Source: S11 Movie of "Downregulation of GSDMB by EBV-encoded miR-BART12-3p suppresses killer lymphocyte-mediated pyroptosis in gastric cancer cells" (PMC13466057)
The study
The authors co-culture human gastric cancer cells, with or without Epstein-Barr virus (EBV), with killer lymphocytes, and test whether the virus and one of its microRNAs, miR-BART12-3p, affect how the cancer cells respond to attack.

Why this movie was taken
It is the control of a pair. AGS-EBV cells (human gastric adenocarcinoma line AGS infected with recombinant EBV strain M81) were transfected with a negative control (NC) inhibitor; the partner movie uses a miR-BART12-3p inhibitor. The cancer cells were pre-stained with calcein AM (green, a live-cell dye held in the cytoplasm while the membrane is intact). NK-92MI natural killer cells were added without this stain, at 4 per cancer cell. Single panel, green fluorescence over a grey transmitted-light image. Labels and arrows in the first frame mark one NK cell and one AGS-EBV cell. The methods state one image every 5 min; the printed clock runs from about 0 to 10 h. Scale bar 25 µm.

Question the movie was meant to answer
What happens to the shape and green signal of control-transfected AGS-EBV cells during co-culture with NK cells, and when?

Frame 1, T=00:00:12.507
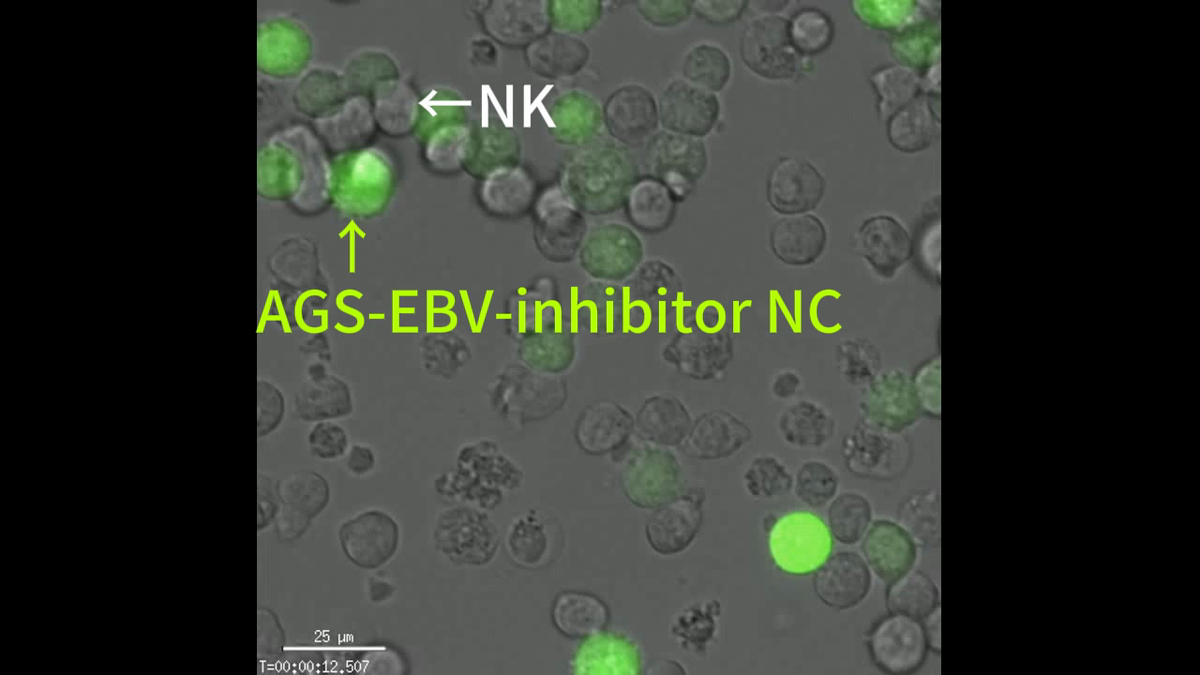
Natural killer cells are meeting virus-carrying gastric cancer cells here, and the contest turns on whether the target's plasma membrane holds. NK-92MI cells, which make their own IL-2, are known to form tight synapses with targets and release perforin and granzymes; the targets can then die by shrinking and blebbing, or by swelling and rupturing. Calcein, trapped after esterases cleave calcein AM, reports membrane integrity: a ruptured cell loses it quickly. Because the NC inhibitor should leave miR-BART12-3p active, this movie gives the baseline for how AGS-EBV cells fare under attack.

At the start, the marked AGS-EBV cell is rounded, about 16 µm across and strongly calcein-positive, so its membrane is holding, and unstained cells, probably NK cells, already press against it. The marked NK cell sits in a similar mixed cluster, although contact alone does not prove a killing synapse. Calcein varies widely between cells; the dim ones may have loaded poorly, begun leaking, or be NK cells that picked up a little dye. The commonly used recombinant M81 genome also carries a GFP gene (PMC4691206), so viral reporter may add to the signal in some targets. The rounded targets are probably recently detached, since healthy AGS cells normally spread. Several unstained, granular or fragmented bodies appear dead already, so later deaths must be judged cell by cell.

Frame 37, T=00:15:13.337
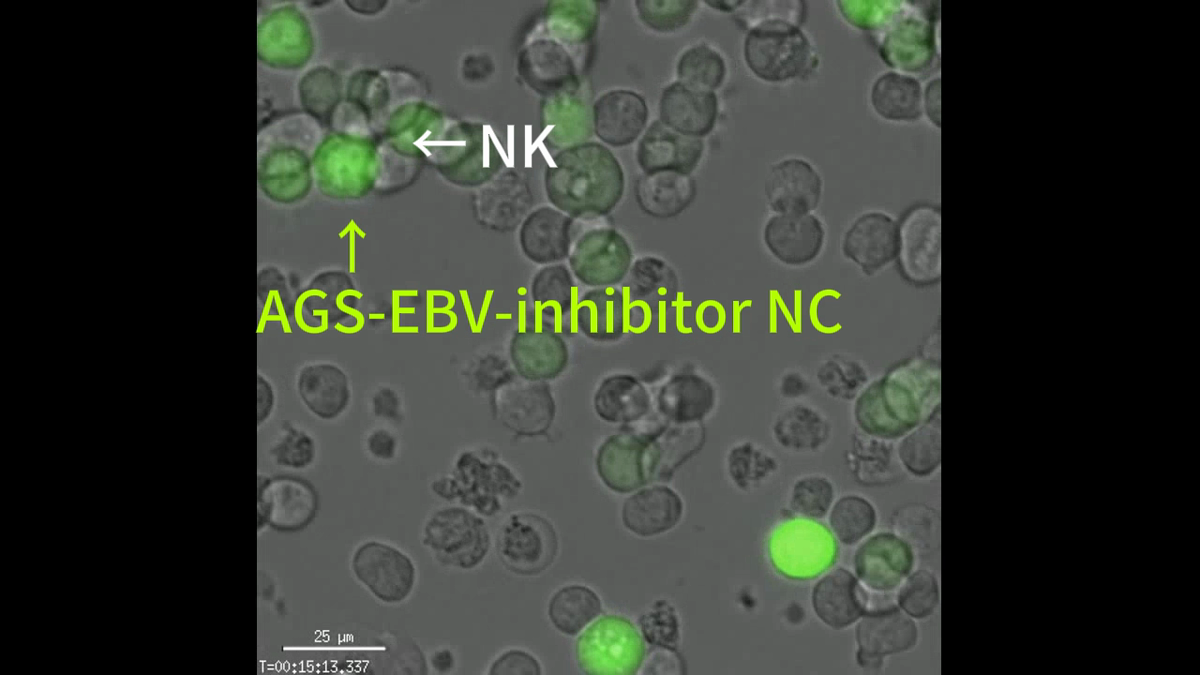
The NK cells are searching and making contacts, while the marked AGS-EBV cell still withstands them. Within 5 min an unstained, elongated cell, probably an NK cell, lies against the target's flank; by 15 min one is still pressed there and another sits at its upper edge. Such shape changes and shifting contacts fit actin-driven crawling and probing of the target surface. Drift of loose cells could explain some of the movement, but not the change in shape.

The target stays about 16 µm across, smooth and strongly calcein-positive, so its membrane has neither ruptured nor begun to bleb. Its signal looks more even, probably because overlying cells and focus have changed. Other bright targets also retain calcein. If lytic granules have been released, they have not yet breached these membranes.

Nearby, one unstained cell turns from smooth to granular and rough-edged, possibly dying; without calcein its identity is uncertain. Elsewhere, unstained cells gather around a dimly stained cell, which also keeps its dye.

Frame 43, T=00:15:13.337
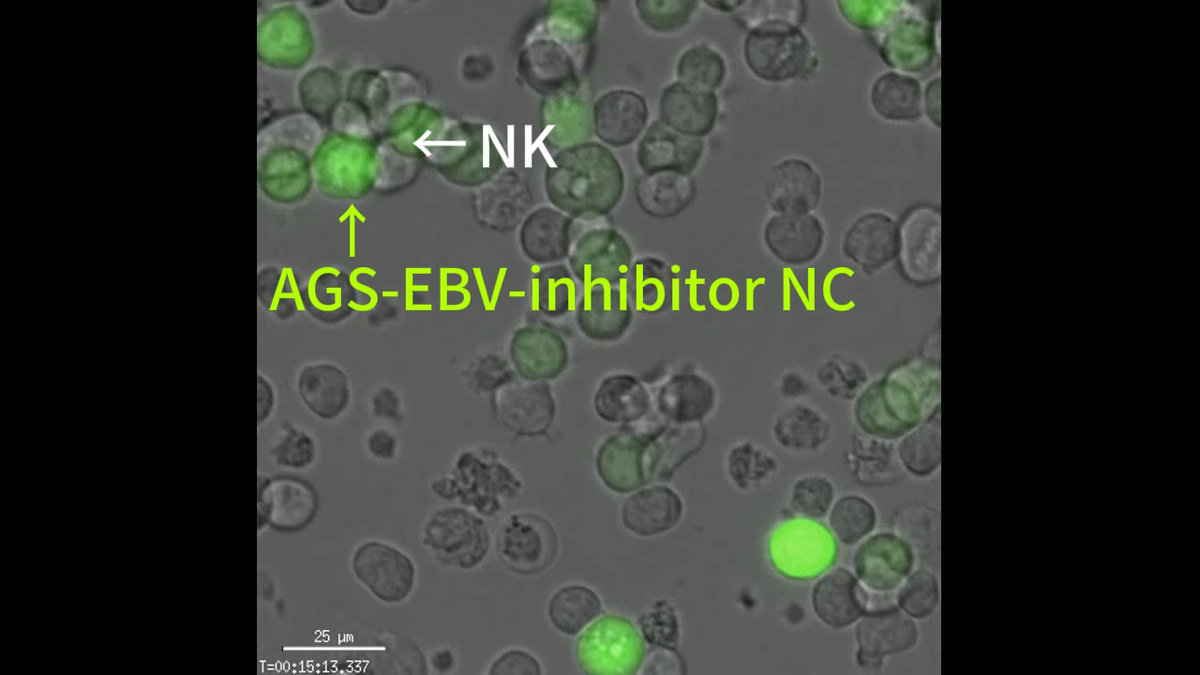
The cells have not moved on from the previous note: the clock still reads 15 min, every cell holds the same outline and contacts, and only the annotation has shifted. The marked AGS-EBV cell's smooth edge and strong calcein signal are therefore not fresh evidence that it survived longer beside its attackers.

One point about identity is worth adding. The cell at the tip of the NK arrow shows clear calcein signal, although NK-92MI cells were added unstained. An NK cell may be lying over a stained target, or it may have picked up some dye, so calcein alone cannot separate attacker from target in this crowded cluster.

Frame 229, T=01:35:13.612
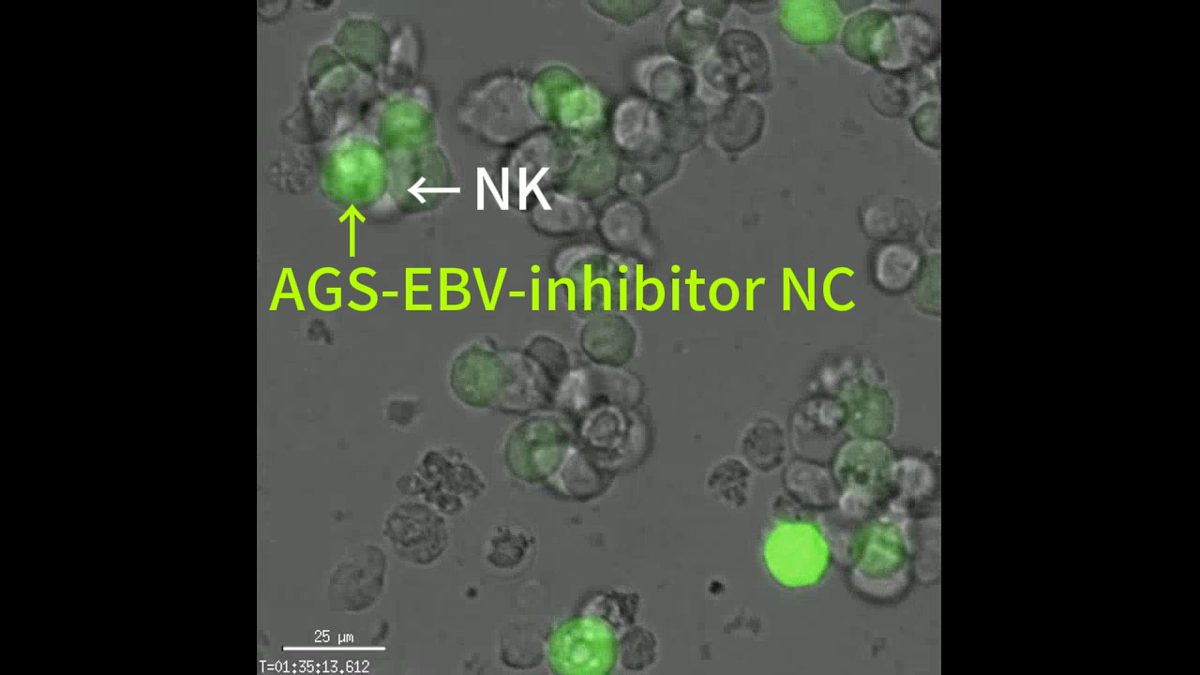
The NK cells are now gathering the targets into compact clusters, yet the control AGS-EBV cells still hold their membranes after about an hour and a half. Scattered unstained cells join calcein-positive ones into multicellular clumps, and several turn elongated or angular where they press in. Active crawling and adhesion probably drive this, helped by NK-92 cells' known tendency to stick to each other.

The marked target stays round, about 16 µm across and strongly calcein-positive. Its uneven signal shifts back and forth as neighbours move over it, so this is not progressive leakage. Prolonged contact has therefore produced neither blebbing nor rupture here. A dim, calcein-positive cell has moved against its flank; the NK arrow now points there, but it could be a poorly loaded target with an NK cell overlying it.

Some unstained cells fare worse: a smooth, isolated one becomes irregular, then pale and granular, probably dying. Its isolation argues against a sustained synapse as the cause, and its identity remains unknown.

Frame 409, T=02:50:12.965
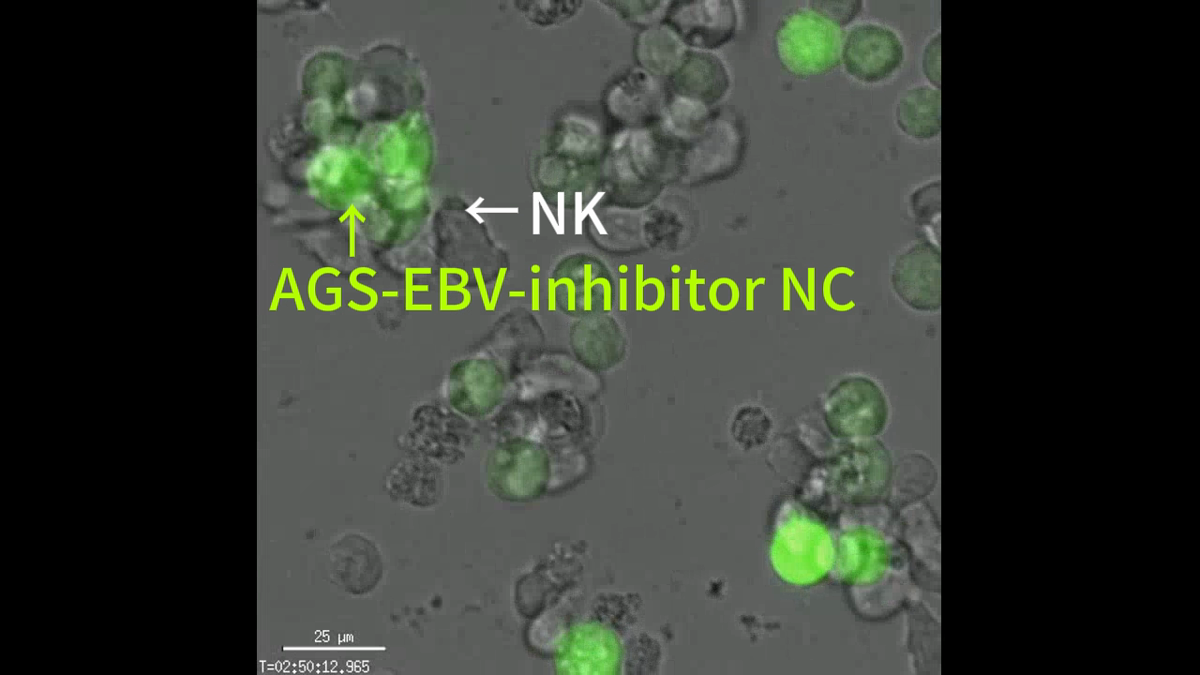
The NK cells and targets are consolidating into a tighter aggregate around the marked AGS-EBV cell, which still shows no sign of lysis at 2 h 50 min. Between about 2 h and 2 h 25 min, two calcein-positive cells from the neighbouring group join it, while unstained cells along its edge stretch from rounded to long, angular forms. That fits NK crawling and adhesion drawing cells together, although loose cells could also be carried passively.

The marked target keeps strong calcein. Its outline looks lumpier in the latest frame, but cells overlap it, so early blebbing is only a possibility. A bright neighbour becomes angular, rounds up, then turns angular again without losing dye, which suggests reversible squeezing or pulling rather than death.

The NK label now marks an unstained, elongated cell, strengthening the earlier doubt that the dim calcein-positive cell was the NK cell. In the adjacent cluster, one dim target turns granular and probably is stressed or dying; most other targets stay smooth and stained.

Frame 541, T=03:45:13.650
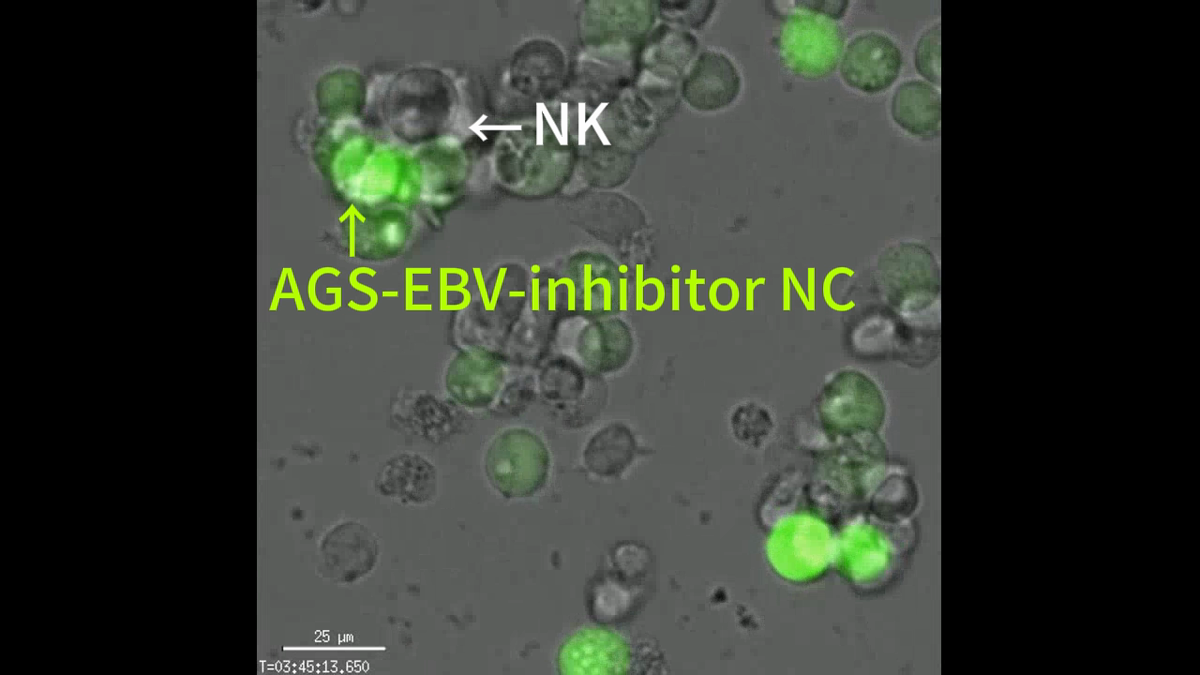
The NK cells keep crawling between targets, and some contacts end without lysis. A calcein-positive target in the group below the marked cell has unstained cells pressed against it until about 3 h 30 min, then lies free from 3 h 35 min, still smooth and stained. Probably those contacts never triggered enough granule release, or the target resisted or repaired the damage. A lone unstained cell, elongated and then rounded with fine protrusions, travels toward that group, as a motile NK cell would.

The marked AGS-EBV cell is clearly round and smooth again by 3 h 15 min, so its earlier lumpiness was probably overlap rather than blebbing. Its bright neighbour roughens in the meantime: from 3 h to 3 h 10 min it is mottled and beaded at its edge, then by 3 h 20 min it is round and fairly smooth with its calcein kept. That could be a bout of blebbing it survives, since other tumour cells repair sublethal perforin damage (PMC8410835), or small cells passing across it. Between 3 h 25 and 3 h 45 min this neighbour is pushed over the marked cell as unstained cells bridge the two aggregates. The pair now looks compact and lobed but keeps strong calcein; rupture does not fit.

A dim target in the joining aggregate stays coarsely vacuolated or granular, probably stressed, yet retains some dye.

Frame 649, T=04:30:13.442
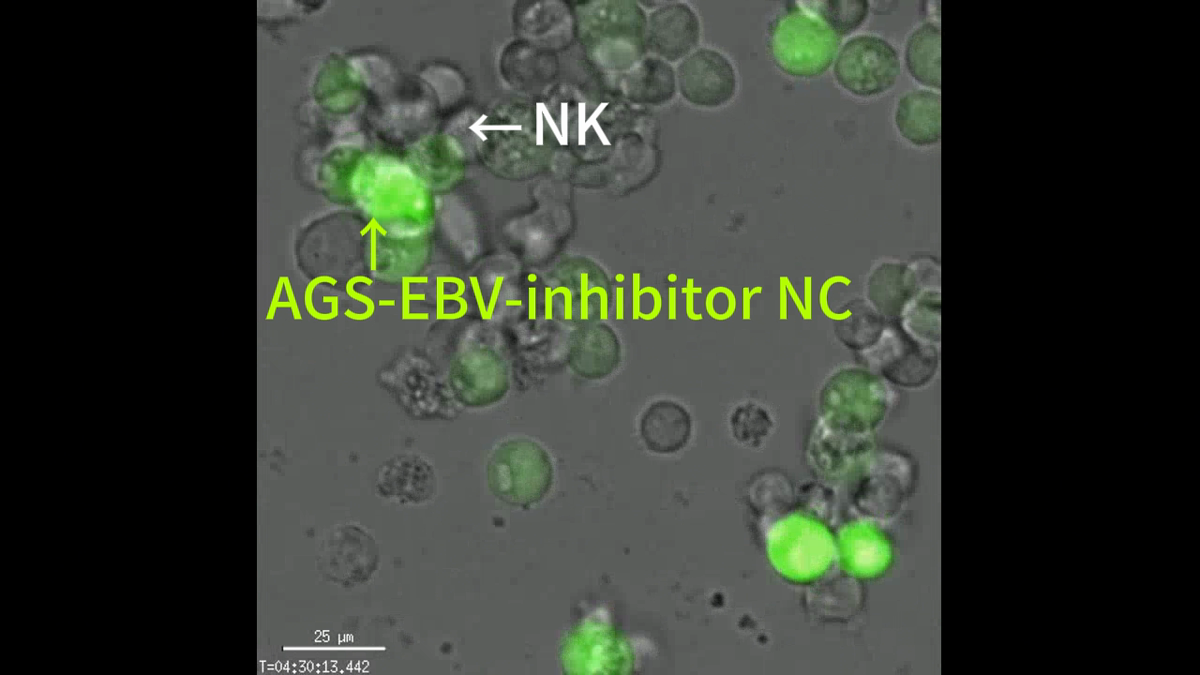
The NK cells are still patrolling, and the isolated, strongly stained target, which already bore unstained neighbours for much of the first 3 h, is contacted again without visible lysis by 4 h 30 min. A small, unstained, rounded cell near it stretches out beside its edge by 4 h, then shortens onto its surface by 4 h 10 to 4 h 15 min. It is out of sight at 4 h 25 min, and a small attachment shows at the same edge at 4 h 30 min. This fits an NK cell crawling and attaching on and off, perhaps forming a synapse; the target looks granular, as it did before contact, and keeps its calcein. In contrast, the lone unstained cell repeatedly elongates and rounds up without settling on a target, as a searching NK cell might.

Around the marked AGS-EBV cell, unstained cells lengthen and bridge the aggregates. A bright, lumpy lobe with small beads projects from the target pair at about 4 h, then merges into a compact mass. It could be early blebbing or overlapping cells, but strong calcein argues against rupture. The free target below also stays smooth and stained, so its earlier contacts still show no delayed lysis.

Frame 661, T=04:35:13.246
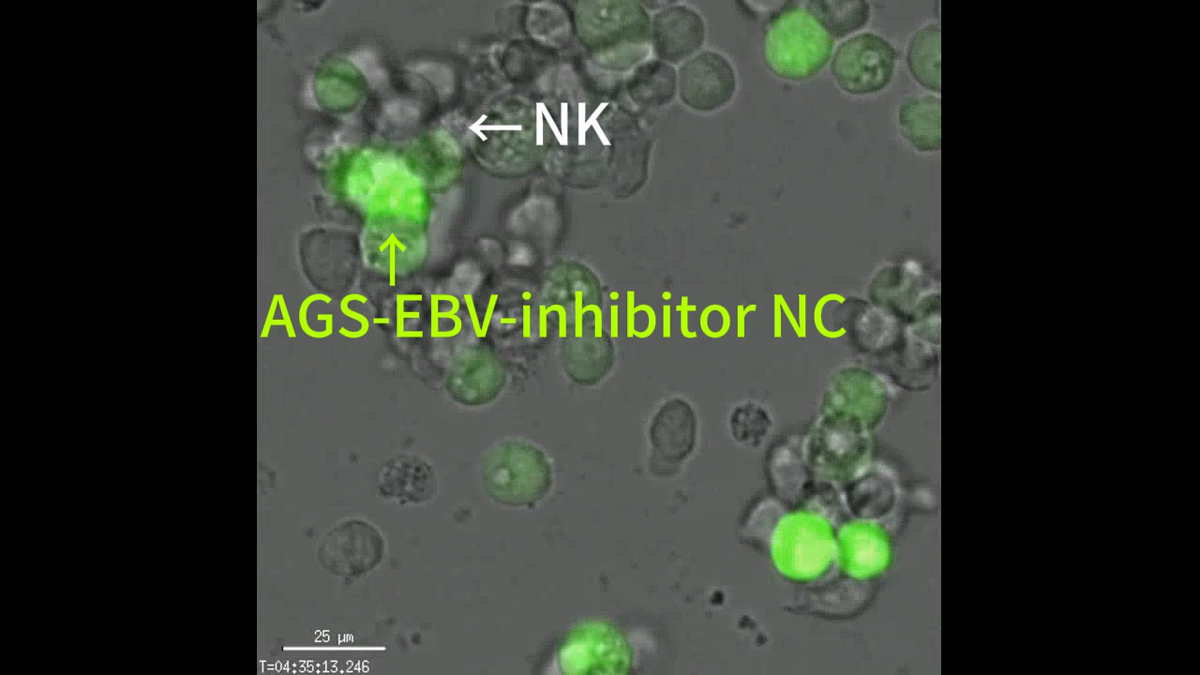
The NK cells are changing shape quickly, and the bright AGS-EBV cells beside them keep their membranes intact. Near the paired bright targets, one unstained cell goes from rounded to angular against a target's flank, and another below the pair flattens and grows a pointed tail. Both fit actin-driven crawling or spreading by NK cells. The lone unstained cell elongates again and pushes out a rounded lobe, more like a motile protrusion than death. Both paired targets stay smooth and strongly stained.

The AGS-EBV label now marks a dimmer cell attached below the bright mass, already dim before the label moved, so this is not sudden calcein loss by the original target. This cell becomes coarser in texture and perhaps slightly paler, and may be stressed or beginning to leak. Its outline persists and changing overlap could explain the difference, so lysis is unproven.

At the isolated bright target, the attachment at its upper edge is no longer visible, so that contact may have ended or slipped out of view.

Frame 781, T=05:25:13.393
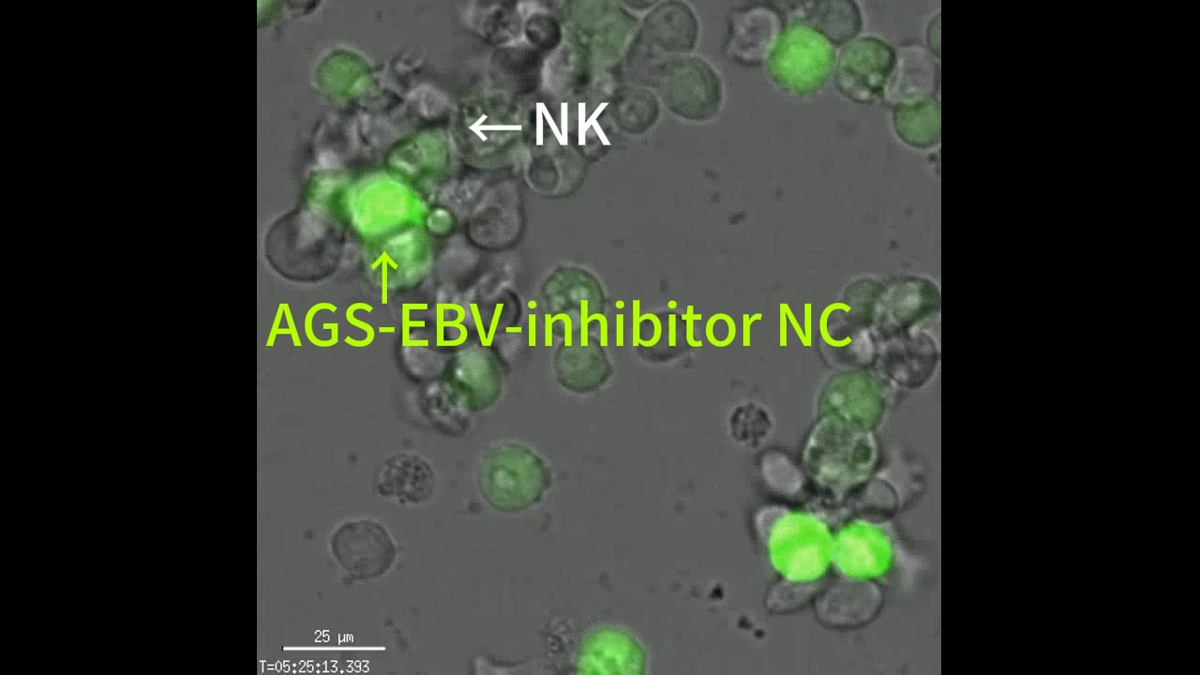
The control AGS-EBV target in the main aggregate now shows its first convincing blebbing, on the side facing unstained cells. A small bright bead appears at its edge by 4 h 50 min, protrudes by 5 h 05 min, looks like two beads at 5 h 15 min, and by 5 h 25 min is a round, dimmer vesicle about 5 µm across, touching or just separated from the cell. Unstained cells, probably including NK cells, lie close beside it, which suggests but does not prove attack. Actomyosin pressure probably pushes out weakened membrane, as in apoptosis or sublethal perforin damage. The body and the bleb both hold calcein, so rupture has not occurred.

The dimmer cell attached below gains bright patches, perhaps from overlap, so my suspicion of leakage there is not supported. The paired bright targets stay round and stained despite several unstained cells pressing on them, so responses remain uneven. In the upper group, a dim target has been filling with clear, calcein-poor vacuoles since about 3 h 20 min, before an unstained cell crawls around it from 5 h to 5 h 25 min. That order makes this contact an unlikely trigger; general stress or a delayed effect of earlier contacts fits better. The lone unstained cell keeps stretching and rounding as it moves, consistent with a searching NK cell.

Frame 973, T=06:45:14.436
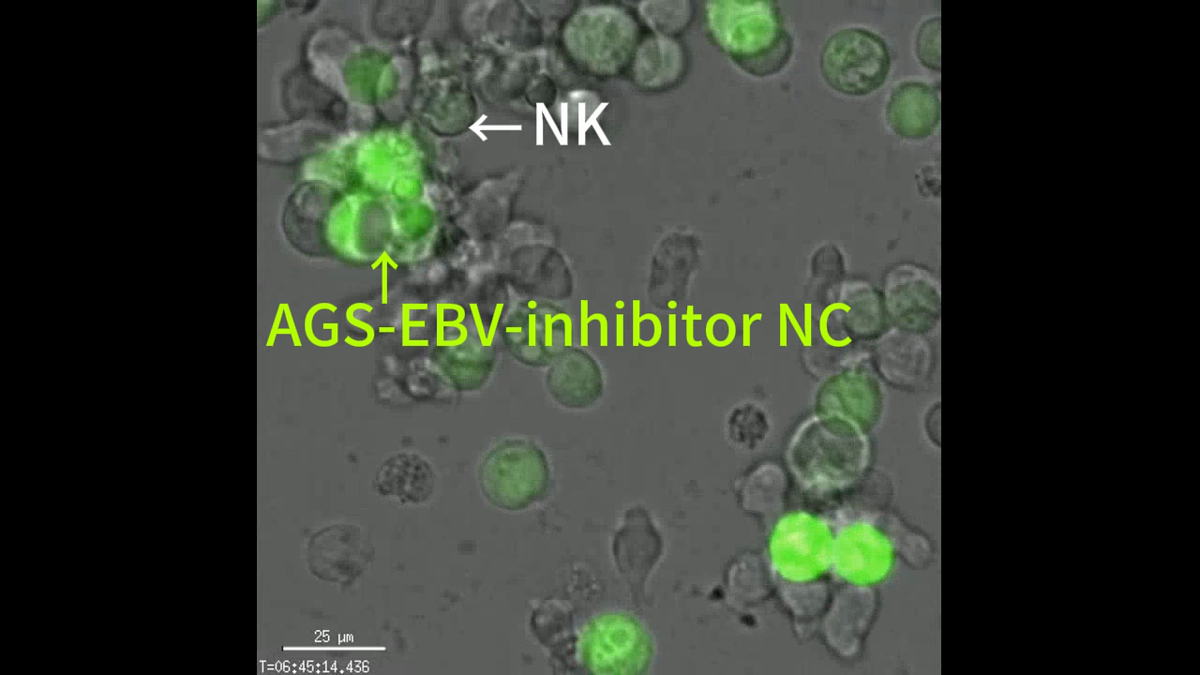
Blebbing is now unmistakable in the main aggregate. The brightest mass looks smooth until 6 h; by 6 h 05 min two bright AGS-EBV cells that had overlapped in it lie apart, one knobbly with blebs and one curved as a crescent around an unstained round area, perhaps a vacuole or an overlapping NK cell. The knobs may have formed, or come into view, within that 5 min step, and beads persist to 6 h 45 min. Such blebbing fits apoptosis, probably granzyme-driven caspase activity raising actomyosin contraction, although crowding hides which NK cell acted and which target this is. The body and many blebs keep calcein, so the cell is breaking up before its membrane ruptures.

Dim, vacuolated targets change differently. The one above the bright pair swells from about 17 µm at 5 h 25 min to 19 µm by 6 h 15 min and clears inside, yet its summed calcein signal does not fall. Water entry is therefore diluting the dye in a cell that still keeps it, not releasing it as full lysis would. The vacuolated target in the upper group has grown from about 14 to nearly 17 µm since 3 h 20 min, also without net dye loss and mostly with no unstained cell attached. Stress vacuolation or slow osmotic swelling could explain both.

The paired targets and the free target stay smooth and stained. Tailed, unstained cells, probably NK cells, crawl nearby.

